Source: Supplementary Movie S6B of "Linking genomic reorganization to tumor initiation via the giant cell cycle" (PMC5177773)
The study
The authors treat cultured human ovarian cancer cells with the spindle drug paclitaxel, let the survivors recover in regular medium, and follow the resulting polyploid giant cancer cells by live fluorescence time-lapse.

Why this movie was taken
It is one of several recordings following individual giant cells. Hey cells carry histone H2B fused to a red protein (mCherry; called RFP in the supplement), marking chromatin, and α-tubulin-EGFP (green), marking microtubules. This version shows only the red channel, a single panel; cytoplasm, cell borders and spindles are therefore not visible. Movie S6A is the same recording with tubulin. The legend describes the followed cell as a giant cell with two nuclei; which objects in the frame belong to it is not marked. Cells received 500 nM paclitaxel overnight; the matching figure panel says recording began on recovery day 19. One image every 10 min, 17 h in total; no printed clock. Scale bar 50 µm.

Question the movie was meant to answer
What happens over time to the number, size, shape and position of the nuclei of a giant cell that survived paclitaxel?

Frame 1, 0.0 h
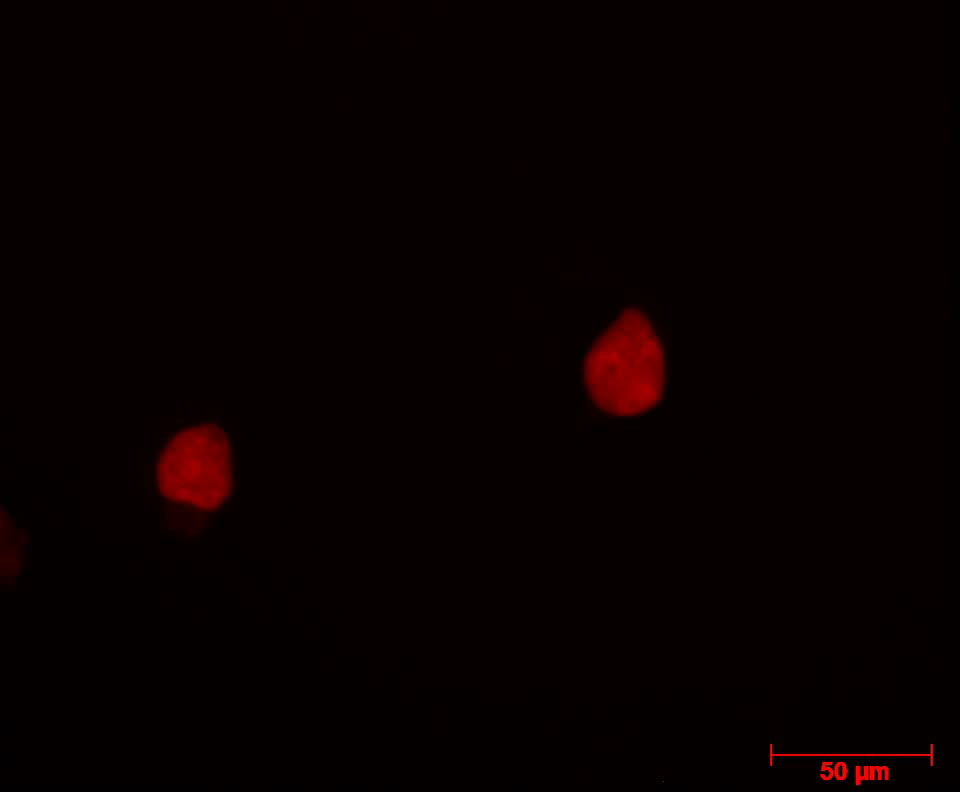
These Hey ovarian cancer cells survived a spindle poison and are now in interphase, with their DNA enclosed in large nuclei. H2B-mCherry is built into nucleosomes, so it reports where the chromatin is and how tightly it is packed. Paclitaxel locks microtubules into stable polymers. In other work, cells held in mitosis this way often slip out without dividing, so their doubled genome stays in one cell as one large, lobed or multiple nuclei. Such giant cells may stay arrested, die, re-enter mitosis, or, as some groups propose, bud off smaller nuclei. The recording tests which of these happens 19 days into recovery.

Two bright nuclei, roughly 25 by 33 µm and 23 by 27 µm, hold mottled, decondensed chromatin with smooth borders, and neither shows condensed chromosomes or apoptotic fragments. Both are large for a cultured cancer cell, which fits extra DNA, although area alone cannot give ploidy. They sit about 135 µm apart, yet the tubulin version of this recording shows a long, thin, microtubule-filled strand arching between their two cell bodies. They are therefore probably the two nuclei of one giant cell already drawn out into two halves, though touching processes of two cells could look similar. The tapered nucleus has a brighter patch at its blunt end. The other is indented by a much dimmer body about 12 µm across, which sits in a tubulin-free hollow inside the same cell half; it may be a small nucleus or an enclosed body. Another dim nucleus lies partly out of view.

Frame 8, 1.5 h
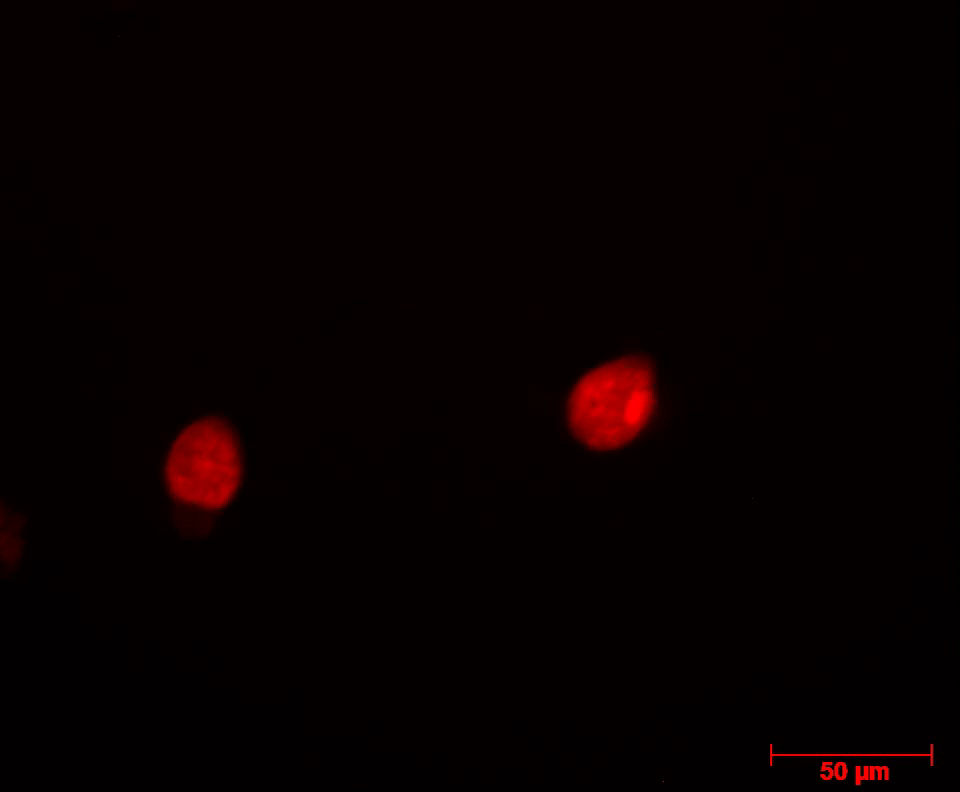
Both large nuclei stay in interphase, while a small, dense piece of chromatin comes into view at the more tapered one. About 10 min in, a bright rod roughly 10 by 3 µm juts from the nucleus's blunt end; by 0.9 h it lies against the nuclear edge, and now it overlies the nucleus as a body about 12 by 6 µm. Overlap would add signal, but the rod was already brighter than the nucleus while outside it, so its chromatin is probably more compact or seen edge-on.

In the tubulin version a fan of microtubules flanks the rod while it lies outside the nucleus. That favours the metaphase plate of a small dividing cell lying over the giant, although a micronucleus, a folded nuclear lobe or debris within the giant cell's own dense microtubules is not excluded. The first image already has a brighter patch there, so refocusing probably revealed the rod, and nothing shows it budding from the nucleus.

The tapered nucleus meanwhile turned and moved about 12 µm, as cytoskeletal pulling or cell migration could do. The other barely moved but became more oval, its dim companion still beside it. The strand between the two cell halves shortens and straightens but stays unbroken in the tubulin version.

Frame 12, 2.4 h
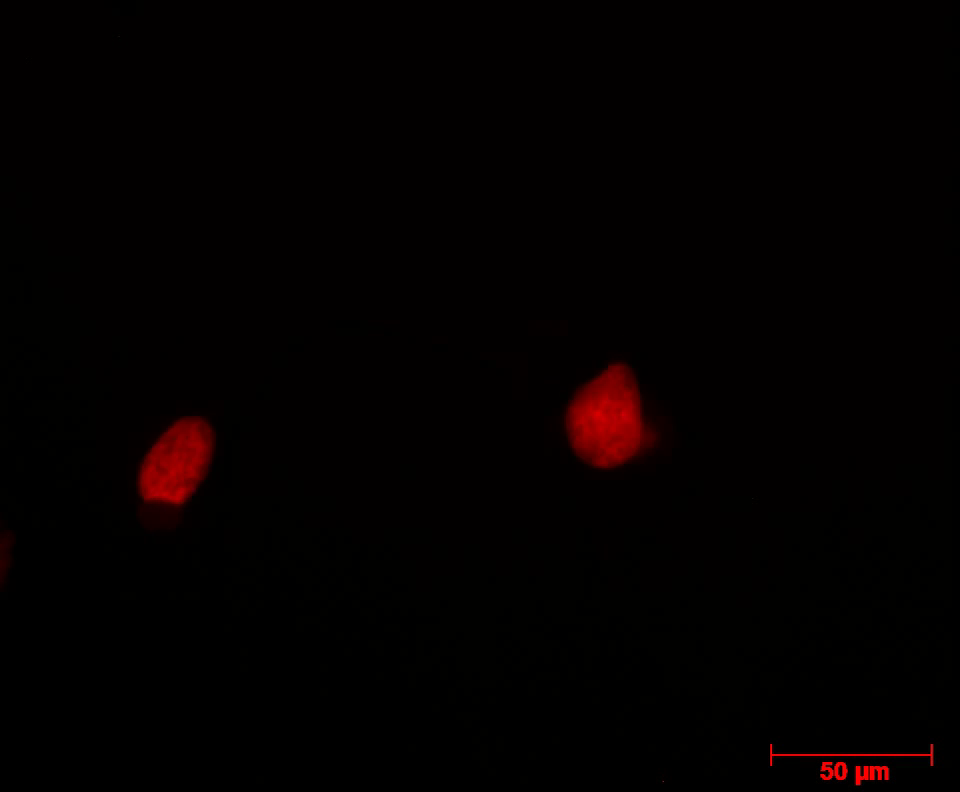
The small dense chromatin body beside the tapered nucleus appears to split in two, which makes a small cell's metaphase plate the likeliest of the earlier candidates. At 1.5 h it is a single rod; by 1.7 h a compact piece lies outside the nucleus, while a bright patch remains over its edge. By 1.9 h the two are about 12 µm apart, separated across the rod's short axis, as in anaphase. By 2.4 h the outer piece is a faint patch at the nuclear margin and the inner one is indistinct, probably through decondensation, defocus or both, since both large nuclei also dim. A shifting micronucleus or debris remains possible without tubulin.

The tapered nucleus stays whole, mottled and in interphase, so it probably did not produce these pieces, although its point is more drawn out. The other nucleus narrows and shifts about 8 µm. Its dim companion travels with it, suggesting that they share a cell or are physically coupled.

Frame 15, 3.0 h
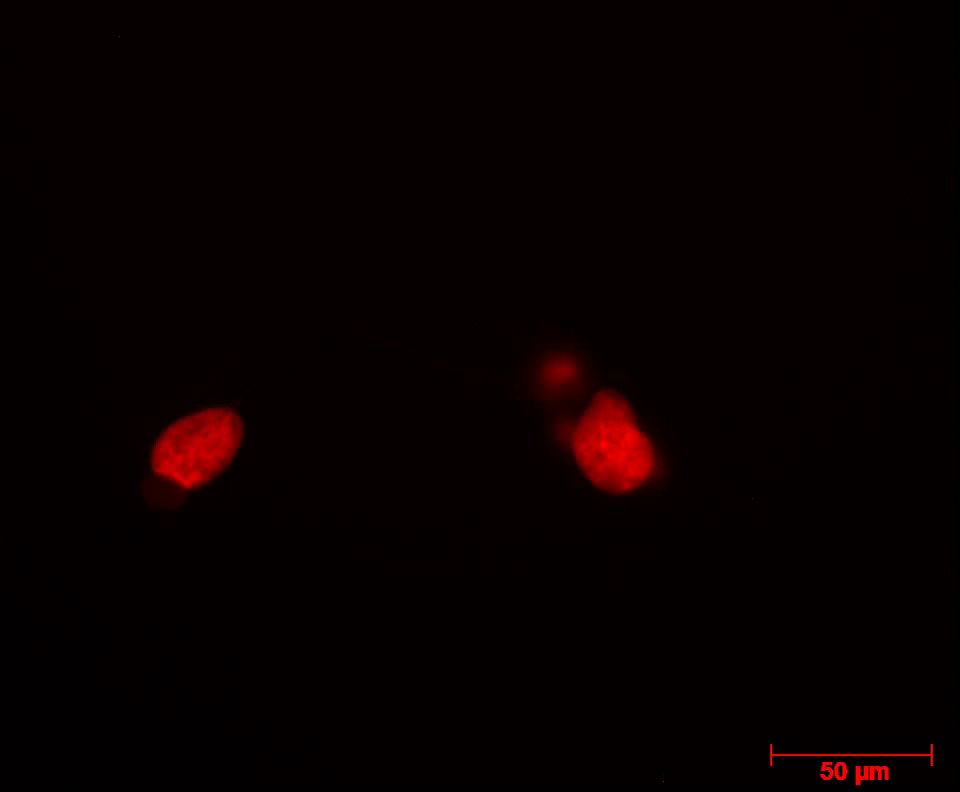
The giant nuclei remain in interphase while small chromatin bodies shift around the tapered one, and these now fit a simple two-way anaphase less well. By 2.6 h a separate body, roughly 12 µm across, lies beyond the tapered tip, where only a trace of signal was visible at 2.4 h. At 3.0 h it is still blurred while the nucleus is sharp, so it probably sits at another height; in the tubulin version it lies within a small rounded body of tubulin signal, as a rounded cell on top of the giant would. Fainter patches flank the nucleus on both sides. Three pieces exceed two daughter sets, but multipolar divisions, most of them three-way, are common after microtubule poisons (PMC10602348), so a dividing small cell is still possible. Apoptotic fragments or mobile micronuclei could also look like this. Nothing visible shows the body budding off.

The tapered nucleus moves about 9 µm and its tip becomes a blunt lobe, with its chromatin still mottled. The other nucleus rotates and shifts about 8 µm, its dim companion staying pressed into the same end, strengthening the case for physical coupling.

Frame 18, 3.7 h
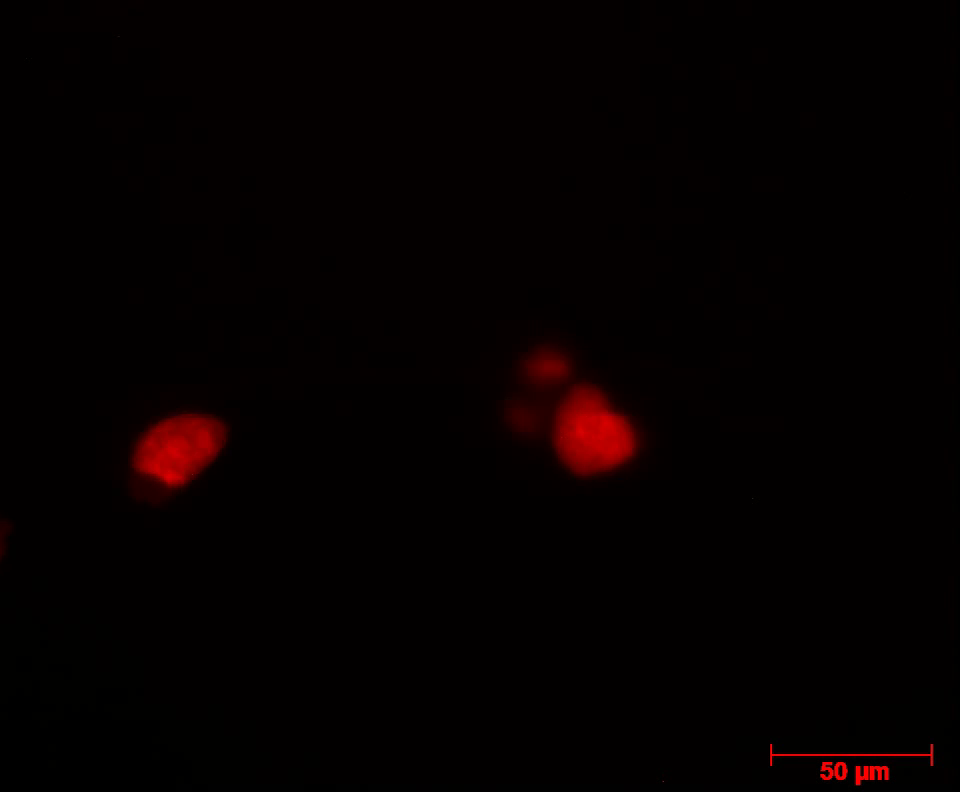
Small chromatin bodies are separating from the lobed giant nucleus, and the largest now looks most like condensed chromatin inside a small rounded cell. When it came into better focus at 3.2 to 3.4 h it measured about 14 by 9 µm, was angular, and was almost as bright as the giant nucleus although far smaller. In the tubulin version a round body of tubulin signal surrounds it, outside the giant's sharp margin. Rounding with dense, angular chromatin suits a small cell in mitosis; a large micronucleus or a dying cell would be less expected but is not excluded. A much fainter second body, first seen at the giant nucleus's flank, now has a clear gap from it; it could have been under the nucleus, so this is not proof of budding. The patch on the opposite flank is lost as focus softens and remains unexplained.

The giant nucleus keeps its bulk but has a deeper notch and a brighter edge between its lobes, probably a fold or overlapping lobes. Both large nuclei shift about 6 µm the same way, while a neighbour's nucleus enters from the opposite direction, so stage drift alone cannot explain it. Migration or the strand that joins the two halves could.

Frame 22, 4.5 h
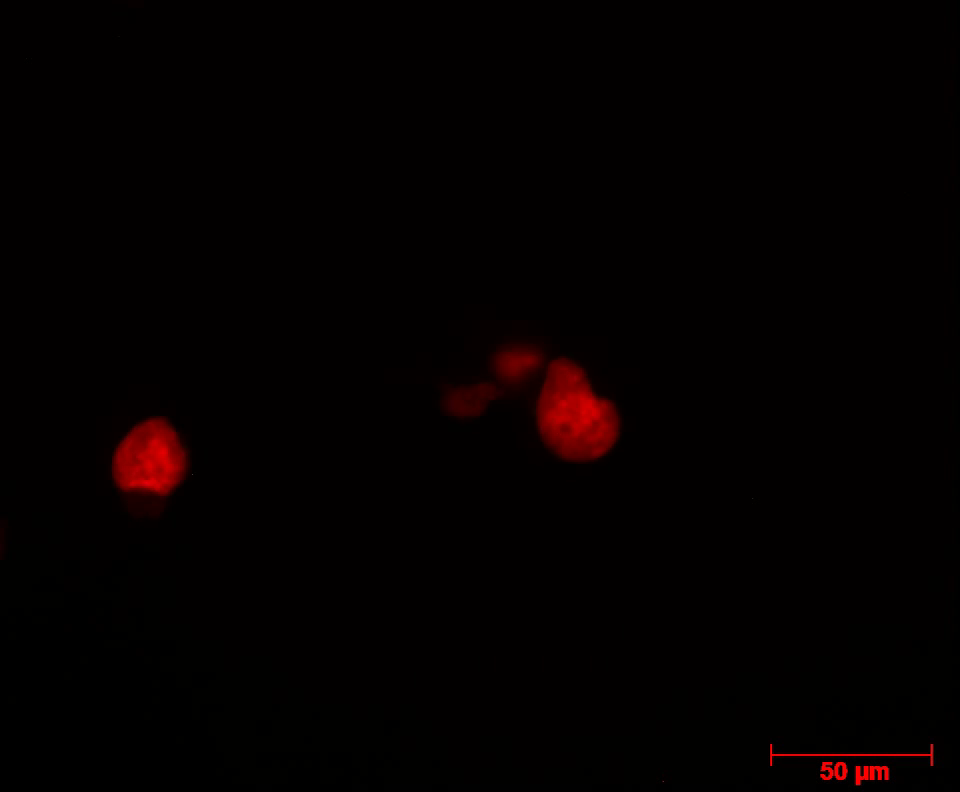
The fainter small nucleus pulls away from the giant one as though carried by its own cell, while the giant nucleus stays whole and in interphase. Relative to the giant nucleus it moves about 13 µm over four 10-min images, and by 4.1 h it has drawn out a thin tail pointing back, as traction during migration could do. A chromatin bridge would look similar, but no strand reaches the giant nucleus.

The fainter body is now nearly in focus yet much dimmer than its brighter, still blurred neighbour. Sister nuclei should inherit similar DNA and H2B-mCherry, but condensed chromatin looks brighter than the same DNA spread out. The brighter one, still inside a rounded tubulin-rich body near the giant nucleus's tip, may simply remain condensed, so the two need not differ in DNA content. In the tubulin version the fainter body has little signal of its own and lies beside the thin strand between the two cell halves.

The giant nucleus's notch persists through refocusing, so it is a real constriction, but it is not visibly pinching off. The distant large nucleus rounds up and turns, its dim companion still pressed against a flattened, bright edge, where the two may overlap.

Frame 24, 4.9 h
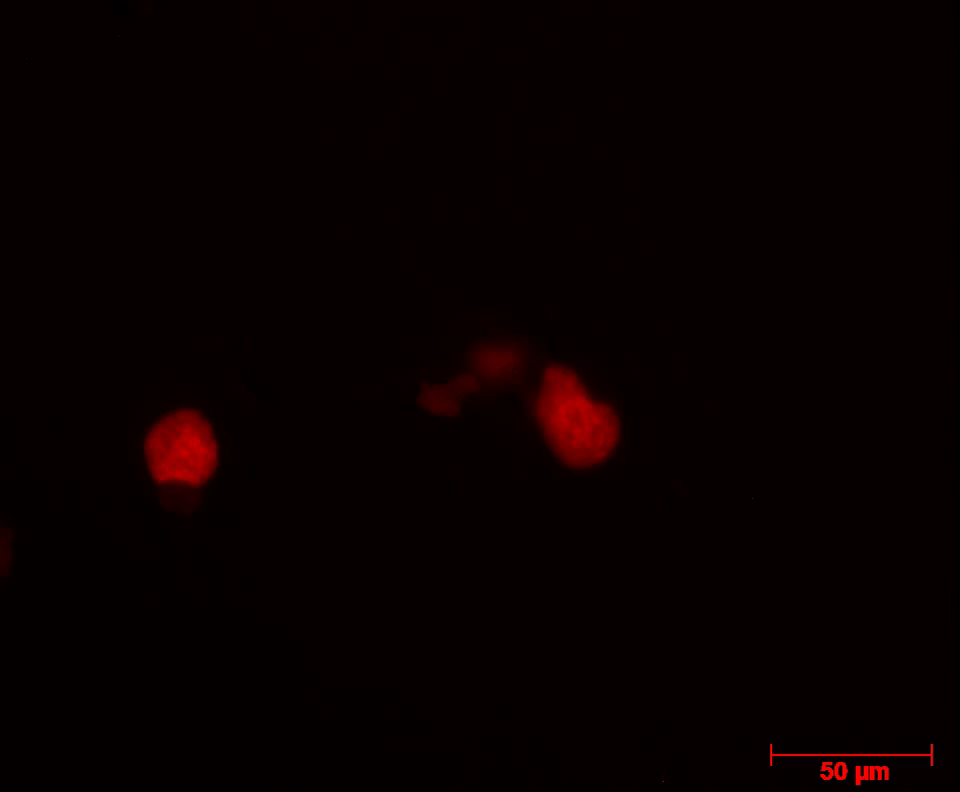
The two large nuclei move independently here: the lobed one stays nearly in place while the distant one travels about 10 µm toward it in steady steps. The gap between them falls from about 133 to 123 µm, and a stationary lobed nucleus rules out stage drift. In the tubulin version a thin strand still runs between the two cell halves, so the distant half is probably crawling, or being drawn in along a shared process, rather than approaching as an unconnected cell. The dim companion makes the same journey against the flattened, bright edge and keeps its tubulin-free hollow, so a shared cell body is now likely.

Both small nuclei move away from the lobed nucleus together, by roughly 6 and 8 µm, and the fainter one's tail now extends almost to its blurred neighbour. They could be linked by a chromatin bridge, share a cell, or merely overlap in projection. The lobed nucleus remains interphase and undivided, its notch no deeper.

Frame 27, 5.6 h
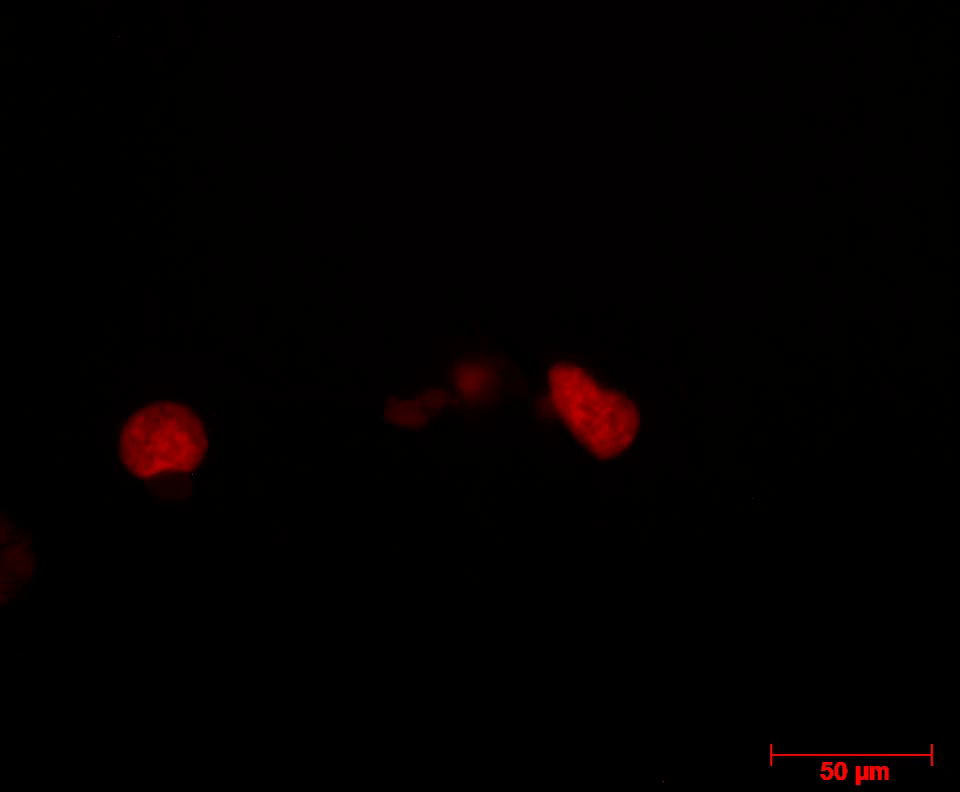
The two large nuclei now move apart, so the approach at 4.9 h was a temporary excursion, not nuclei gathering together. The distant nucleus moves back about 6 µm and the lobed one about 5 µm the other way, widening the gap from about 123 to 133 µm. The tubulin version shows a continuous thin strand stretched between the two cell bodies, so this looks like two halves of one drawn-out cell pulling in opposite directions. The distant nucleus broadens and rounds, probably flattening as its half spreads, while its dim companion follows and now sits in a concave indentation.

The two small nuclei move about 10 µm further from the lobed nucleus, staying roughly 23 µm apart. They lie along the strand, so a common track, a shared cell or a physical link could each keep them together. The fainter one's tail has swollen into a second lobe, so it looks more like deformed nucleus than a bridge.

A dim patch persists at the lobed nucleus's flank from 5.2 h. It lies where the nuclear edge was, so the retreating nucleus probably uncovered it; budding is not shown. The notch becomes shallower, arguing against pinching off.

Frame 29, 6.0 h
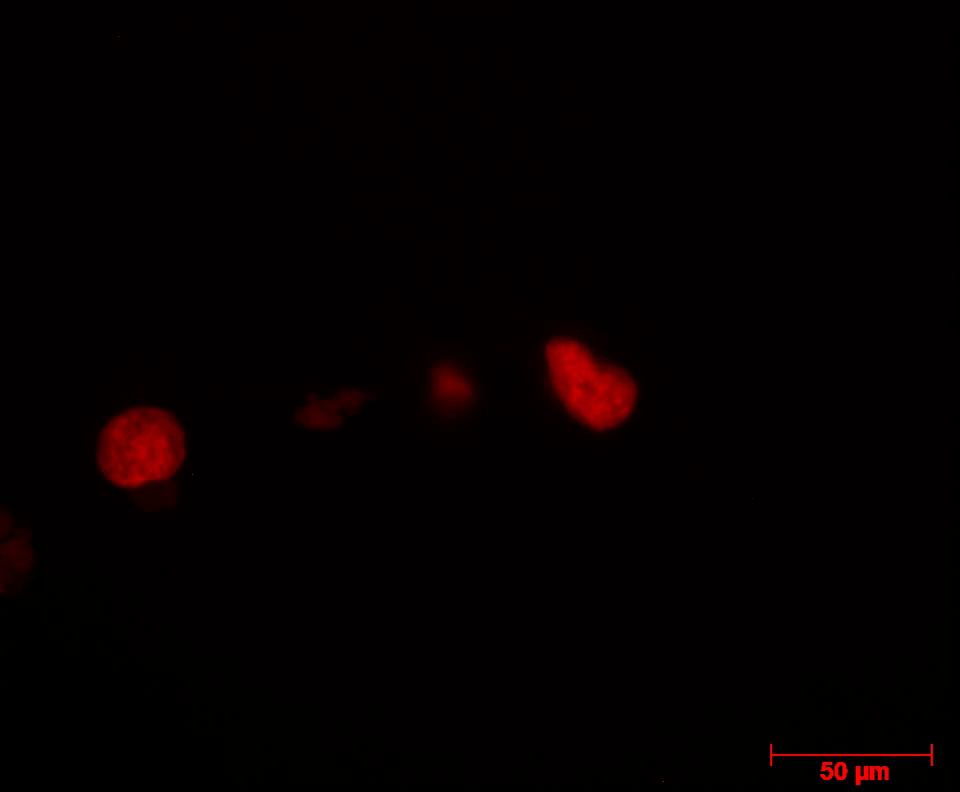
The two small nuclei part company, so a firm physical link between them now looks unlikely. The fainter one travels about 27 µm in 20 min, roughly 17 µm in the first half and 10 µm in the second, heading toward the distant giant nucleus. Its blurred neighbour moves about 9 µm and then nearly stops, so their separation almost doubles, from about 20 to 38 µm, with no chromatin strand between them. The fainter nucleus keeps its thin, lobed shape with the narrow end trailing, and in the tubulin version it runs along the thin strand that joins the two halves of the giant cell. It has only weak tubulin signal around it, which suits a small, weakly labelled cell using the strand as a track, although transport within the strand would look similar. The neighbour is still a rounded, tubulin-rich ball.

The lobed giant nucleus shifts about 8 µm, then pauses, still mottled and whole. Its notch is deeper again, so the indentation fluctuates rather than progressing toward fission. The dim flank patch is lost, perhaps beneath the nucleus or out of focus. The distant nucleus and its dim companion move about 7 µm further away together.

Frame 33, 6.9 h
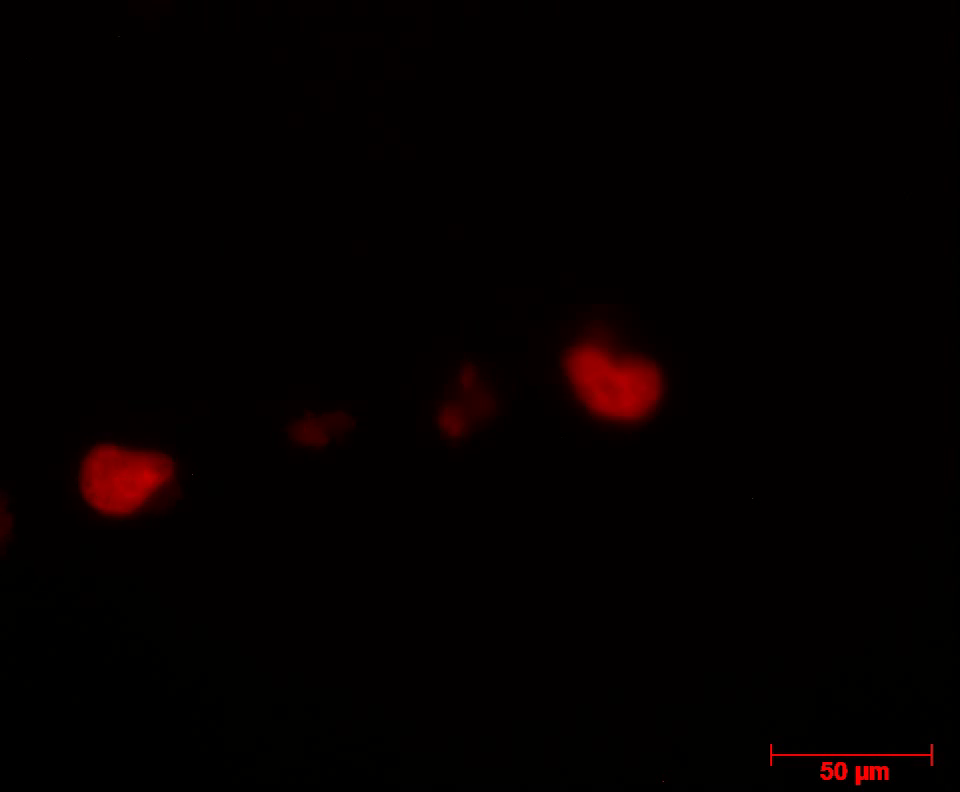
A small rounded cell beside the lobed giant appears to divide its chromatin three ways. At 6.0 h the cell is a tubulin-rich ball around one blurred, bright chromatin mass; one image later the mass has become separate pieces, one of them bent like a small ring, and by 6.9 h three bodies have drawn apart while staying close together. Their peak brightness stays near that of the single mass until 6.5 h and then drops by more than a third, probably through decondensation and defocus. A rounded cell whose dense chromatin separates in one 10-min step fits a multipolar anaphase better than a micronucleated interphase cell. Multipolar divisions, usually three-way, are well known under microtubule poisons (PMC10602348). No spindle is resolved, so fragmentation in a dying cell is not excluded. Nothing here detaches from the giant nucleus.

The distant giant nucleus stays in interphase but changes from round to pear-shaped between 6.2 and 6.7 h, with a blunt lobe bulging over its dim companion. It moves about 11 µm, mostly before 6.7 h, and the lobe lies to its rear, so cytoskeletal drag or squeezing around the companion is likely; no piece separates.

The fainter small nucleus slows to about 7 µm. The lobed giant turns and its notch broadens without fission; the haze beside it is out-of-focus chromatin of unknown origin. The giant nuclei now sit about 154 µm apart, with the tubulin strand stretched between them but still traceable.

